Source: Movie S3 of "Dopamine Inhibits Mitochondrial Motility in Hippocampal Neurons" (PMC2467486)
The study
The authors grow hippocampal neurons from embryonic day 18 rats in glia-conditioned medium, film their mitochondria for hours by fluorescence microscopy, and test what dopamine, drugs acting on its D1 and D2 receptors, and serotonin do to mitochondrial movement.

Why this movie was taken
It is a check on the health of mitochondria in neurons given dopamine (30 nM in the study). Mitochondria are labelled with the vital dye JC-1, which reports mitochondrial membrane potential; signal is lost when the potential is lost. The frames show a single red channel on black; in general, red JC-1 signal marks mitochondria with a high potential. A parallel culture given the uncoupler FCCP, as a control, is in a separate movie. One panel, 170 frames; the printed clock, read as h:min:s, runs from 00:00:00 to 02:49:00, about 1 min per frame. Whether dopamine was added before or at the first frame is not stated. No scale bar is given.

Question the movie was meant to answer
Does the JC-1 signal of the mitochondria change over time after dopamine is added, and if so, when and where?

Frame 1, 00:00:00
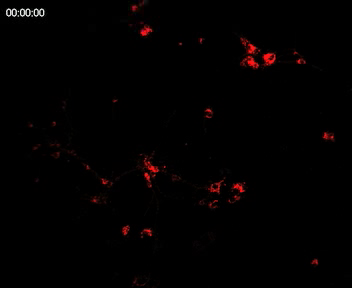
Neuronal mitochondria pump protons out of the matrix and so hold a steep voltage across the inner membrane. That voltage drives calcium uptake and protein import, and ATP synthesis where ATP synthase runs forward; in another lab's embryonic rat hippocampal cultures, respiration mainly held the voltage while glycolysis made most of the ATP (PMC3541538). JC-1, a cation, accumulates in the matrix with the voltage and aggregates where it is high, so the aggregate signal marks polarized mitochondria. Motors carry mitochondria along neurite microtubules between soma and periphery. Dopamine, through D1- and D2-type receptors, may alter that traffic, and this movie asks whether the potential survives the exposure; a trafficking change would mean little if the organelles were failing.

At clock zero the mitochondria are energized in many cells. JC-1 is strongest in cell bodies, where mitochondria pack around unlabelled nuclei and form rings or crescents, clearest in the isolated round cell and in the cluster of large somata. Fainter beaded signal follows a few thin neurites, probably because mitochondria there are sparse and small rather than depolarized. Cells differ in brightness, which could reflect mitochondrial mass, dye loading or focus as well as potential, so each cell is best judged against its own start. Since dopamine may already be present, this frame is a reference rather than a proven untreated baseline.

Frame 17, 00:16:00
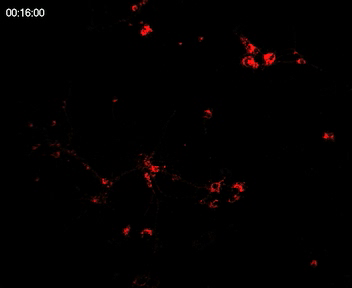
The mitochondria keep their JC-1 aggregates through these 16 minutes: every soma energized at the start still carries signal, no cell or neurite goes dark, and the total is unchanged. That is too early to exclude uncoupling. In this study's FCCP culture, total aggregate signal is still about 94% of its start at 16 minutes on that movie's clock, with losses only in some regions, so aggregate loss can lag or be patchy.

Mitochondria inside some somata shift modestly. In the large-cell cluster, one soma now shows a clearer ring around its nucleus, while the isolated round cell's ring looks more like a crescent and has lost about a seventh of its signal. Local transport could do this, but so could slight cell movement or focus drift. The beaded mitochondria along the central neuron's neurite, and the small cells at its far end, gain roughly a fifth to a quarter in signal; continued dye aggregation or better focus is as likely as a real rise in potential. Sparse neurite mitochondria thus remain polarized too.

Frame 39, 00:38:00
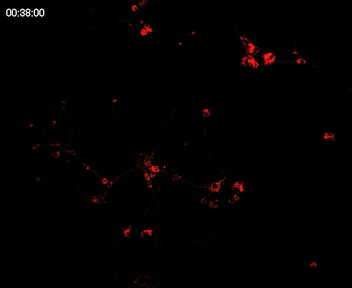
Most mitochondria still hold their potential at 38 minutes: JC-1 aggregate signal persists in every soma and along the beaded neurites between the central cell and its neighbours, and the total is about 94% of its start. This now separates the culture from uncoupling, because the FCCP culture keeps under a fifth of its signal at the same time on its own clock. The movie does not show how the voltage is maintained; respiration is the usual source.

Small local changes appear. The solitary small cell near the corner has lost about a quarter of its signal, and the lower soma beside the ringed pair dims after a brief rise. The faint bottom-edge cell only looks more diffuse, with its total unchanged.

The clearest change is movement. A small JC-1-positive body between the upper somata and the large-cell cluster travels about one width of the isolated round cell, while the spot beside it stays put, so stage drift is not the cause. It could be a small migrating cell or a loose cell fragment; with no visible neurite beneath it, axonal transport is hard to claim. The isolated round cell shifts slightly and its mitochondria look like a ring again, so its earlier crescent was not lasting damage.

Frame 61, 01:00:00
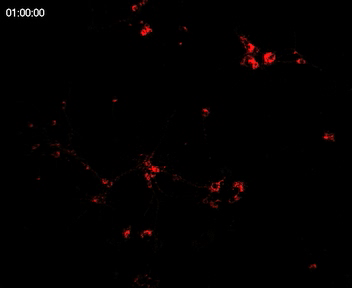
Most mitochondria remain polarized at one hour: JC-1 aggregate signal persists in every soma and along the beaded neurites, with the total about a tenth below its start. The faint bottom-edge cell has brightened by a third and its beads are clearer, so it is not losing potential, and the lower soma beside the ringed pair is steady. The solitary cell near the corner is the exception: it keeps only about 60% of its signal while creeping steadily in one direction, so cell movement, rounding or a real fall in potential could contribute.

The isolated round cell now shows a clearer row of faint mitochondria along the thin process below its soma. They may have been transported into the process or come into better focus; the steps are too small and dim to follow single organelles. In the large-cell cluster, mitochondria ring one nucleus more openly. A small ringed JC-1-positive body also begins to shift toward the lower soma beside the ringed pair.

The small travelling body keeps moving at a similar pace, still past a stationary neighbour. Its retained signal suggests that it contains energized mitochondria, which fits a small motile cell better than inert debris, though a living cell fragment remains possible.

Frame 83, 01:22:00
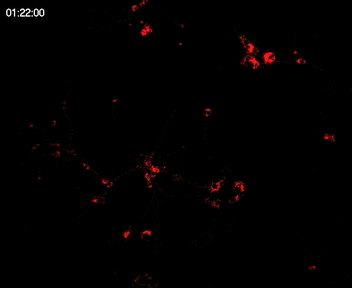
The neurons keep their mitochondria polarized at 1 h 22 min, but a slow decline has begun: JC-1 aggregate signal remains in every soma and in the beaded neurites, while the total is about 16% below its start. The loss is uneven. The solitary cell near the corner keeps about half its signal, the isolated round cell under two thirds and the far-edge cell about 70%, whereas the bottom-edge cell brightens further and the small cells beyond the beaded neurite stay above their start. Uniform bleaching would not give that pattern by itself, and the pace is nothing like the FCCP culture's steep loss.

The isolated round cell shifts slightly sideways while its mitochondrial ring becomes smaller and dimmer, yet the mitochondria in its process stay visible. Rounding, a changed focal position or partial depolarization of the soma could each explain this. The left soma of the lower pair moves off from a small clump of mitochondria that stays behind, probably in a trailing process. The travelling body slows to under half its earlier pace as it shrinks and fades.

Between the round cell and the central neuron, a tiny JC-1-positive spot moves during the first several minutes, then stays put. Such a run and pause resembles mitochondrial transport, but no visible neurite carries it, so a fragment remains possible.

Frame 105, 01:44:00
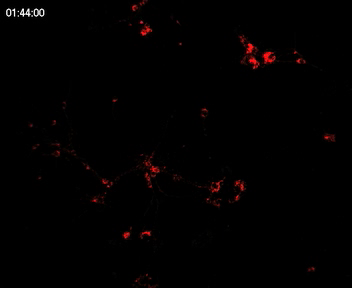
The neurons still hold visible mitochondrial potential at 1 h 44 min: JC-1 aggregate signal persists in every soma, and the large-cell cluster stays strong at about four fifths of its start. Dimming is now substantial in some cells. The central neuron keeps about two thirds of its signal, the far-edge cell 60%, and the isolated round and corner cells under half, while the bottom-edge cell has doubled. Bleaching probably supplies a shared background loss, but it cannot alone explain this spread. The fading cells do not visibly blur, so simple defocus is less likely, though leaving a thin focal plane, losing mitochondria or a partial fall in potential remain possible.

The isolated round cell shifts back sideways by about a third of a soma width, and its mitochondrial ring opens around the nucleus while dimming. The nearest mitochondria in its process stay almost in place, so the soma is moving relative to a process that is probably anchored to the substrate, with these mitochondria docked in it.

The small travelling body speeds up and becomes a thin dim streak with a fainter patch just ahead, as a leading process might look; a fragment losing potential or leaving focus is also possible. The spot between the round cell and the central neuron remains paused.

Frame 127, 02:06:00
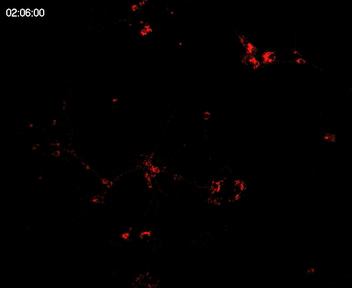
The neurons keep visible mitochondrial potential past two hours: JC-1 aggregate signal persists in every soma and in the beaded neurites, with the total a little under three quarters of its start. The fading remains selective. The isolated round cell and the corner cell keep less than 40% of their signal and the far-edge cell about half, while the left soma of the lower pair and the cells beyond the beaded neurite hold nearly steady and the bottom-edge cell is still brightening. Local loss of potential or of mitochondria is therefore a possibility beside bleaching and focal position.

The isolated round cell's soma reverses its sideways shift and moves toward its process, and its mitochondria gather into two caps on opposite sides of the nucleus. The process keeps its row of faint mitochondria, so soma and process probably remain one cell, with the soma moving or turning. Beside the ringed pair, the small ringed body now reaches the lower soma, and their mitochondria are hard to tell apart.

The small travelling body covers its longest step so far and is now compact and brighter, so its earlier fading was more likely focus or orientation than lost potential. The paused spot near the central neuron hardly moves, but a very faint line now seems to run from it toward that neuron. If this is a neurite, the spot is probably a docked mitochondrion.

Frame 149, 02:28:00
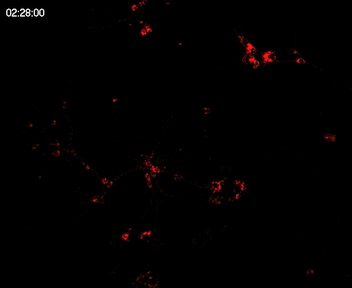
The neurons still keep most visible mitochondria polarized at 2 h 28 min: JC-1 aggregate signal persists in every soma and along the beaded neurites, with the total about 30% below its start. The isolated round cell and the corner cell, however, have fallen to roughly 30% of their own starts and the far-edge cell to under half. The bottom-edge cell is nearly three times brighter, so these cells are changing individually; a local fall in potential cannot be excluded in the dimmest, any more than a shift in focal position.

The paused spot near the central neuron resumes moving. It stays put for several minutes, then creeps steadily toward that neuron along the faint line seen earlier. This strengthens the case for a polarized mitochondrion carried along a neurite, although mitochondria elsewhere often run near 1 µm/s (PMC5084152) and this creep is probably far slower, so brief unresolved pauses or a moving fragment remain possible.

The isolated round cell reverses again, its soma shifting a little under half its width away from its process, whose faint mitochondria stay nearly in place. The soma thus moves back and forth relative to an anchored process rather than migrating in one direction. The small travelling body reaches the field edge, dimmer and bent into a hook.

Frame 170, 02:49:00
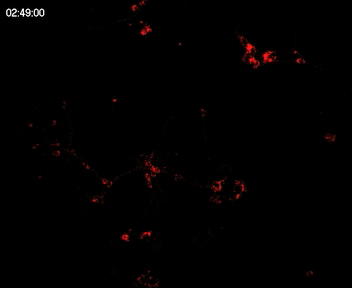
The neurons end the recording with most visible mitochondria still polarized: at 2 h 49 min, JC-1 aggregate signal remains in every soma that carried it at the start, and the total is about 65% of its start. The isolated round cell keeps only about a fifth of its signal, the corner cell a quarter and the far-edge cell under 40%, while the small cells beyond the beaded neurite stay near their start and the bottom-edge cell has nearly tripled. This argues against general uncoupling, but bleaching, focal position and partial depolarization cannot be separated in the cells that faded.

The spot approaching the central neuron creeps closer for about ten minutes, then stops short of the soma. It dims only modestly and stays visible to the end, so a polarized mitochondrion that has paused again remains the simplest reading.

The isolated round cell's soma shifts gradually toward the central neuron's side, and its mitochondria condense from caps into small clumps as their signal falls. Its process keeps its faint mitochondria almost in place, which again suggests a soma moving or turning on an anchored process; early decline of this cell is also possible. The small travelling body crosses the field edge at about 02:38.

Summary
Neuronal mitochondria pump protons outward, and the resulting voltage supports calcium uptake, protein import and, where ATP synthase runs forward, ATP production. JC-1 aggregates where that voltage is high, so its signal marks energized organelles. From 00:00:00 to 02:49:00, every soma followed and the beaded neurites of the central neuron kept aggregate signal. The total held for about 25 minutes, then fell slowly to about 65% of its start. The loss was uneven: the isolated round cell ended near 20% of its own start, the solitary cell near the corner near 25% and the far-edge cell near 40%, while the small cells beyond the beaded neurite ended near their start and the bottom-edge cell, clearer from 01:00:00 onward, nearly tripled.

Within this state, cells and organelles moved. A small JC-1-positive body travelled past a stationary neighbour and left the field at about 02:38. The isolated round cell shifted back and forth above a process whose mitochondria stayed nearly in place, while its ring became caps by 02:06:00 and small clumps by the end. The corner cell crept steadily in one direction by more than its own width. A tiny spot moved, paused, then crept toward the central neuron.

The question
The movie answers this partly. JC-1 aggregate signal shows no abrupt or general loss. At 00:38:00 the total is about 94% of its start, whereas the study's FCCP culture has fallen to about 18% at the same time on its own clock; exact times of drug addition are unknown. A stable signal during the first quarter hour would not have excluded uncoupling, because the FCCP culture's total also stays high then. Later, signal does change: a gradual, culture-wide dimming, plus much larger losses in the corner cell (from about 00:38:00) and the isolated round and far-edge cells (clear by 01:22:00). Uniform bleaching cannot explain that spread alone, and the cells fade without obvious blur, so focal position, fewer mitochondria or partial depolarization remain open. The brightest pixels are saturated early, so losses in the large-cell cluster are probably underestimated. Without the green monomer signal, a confirmed pre-dopamine baseline or an untreated culture, the movie excludes general collapse but not partial or single-cell loss, and cannot assign any change to dopamine.

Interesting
First, the small travelling body covers about five widths of the isolated round cell in roughly two hours, in a nearly constant direction but at uneven speed, slowest around 01:10 to 01:30. A fainter patch often leads it. It could be a migrating cell with a leading process, or a carried fragment. I am confident of the movement, but not of its identity. Phase contrast with a nuclear dye and neuronal and glial markers would tell.

Second, the isolated round cell's soma moves while mitochondria in its process stay put, and its somatic signal falls by about 80%. This could mean an anchored process with docked mitochondria and a loosely attached, perhaps failing, soma. I am confident of the movement and the dimming, unsure of their cause. A ratiometric JC-1 recording, membrane labelling, z-stacks and a death marker would test it.

Third, a small ringed body beside the ringed pair moves toward the lower soma by about its own width and is hard to separate from it from about 02:06:00. Contact or clustering of two small cells is possible. I am fairly sure of the approach, unsure of the cause. Membrane and nuclear labels in treated and untreated cultures would separate cell movement from mitochondrial rearrangement.

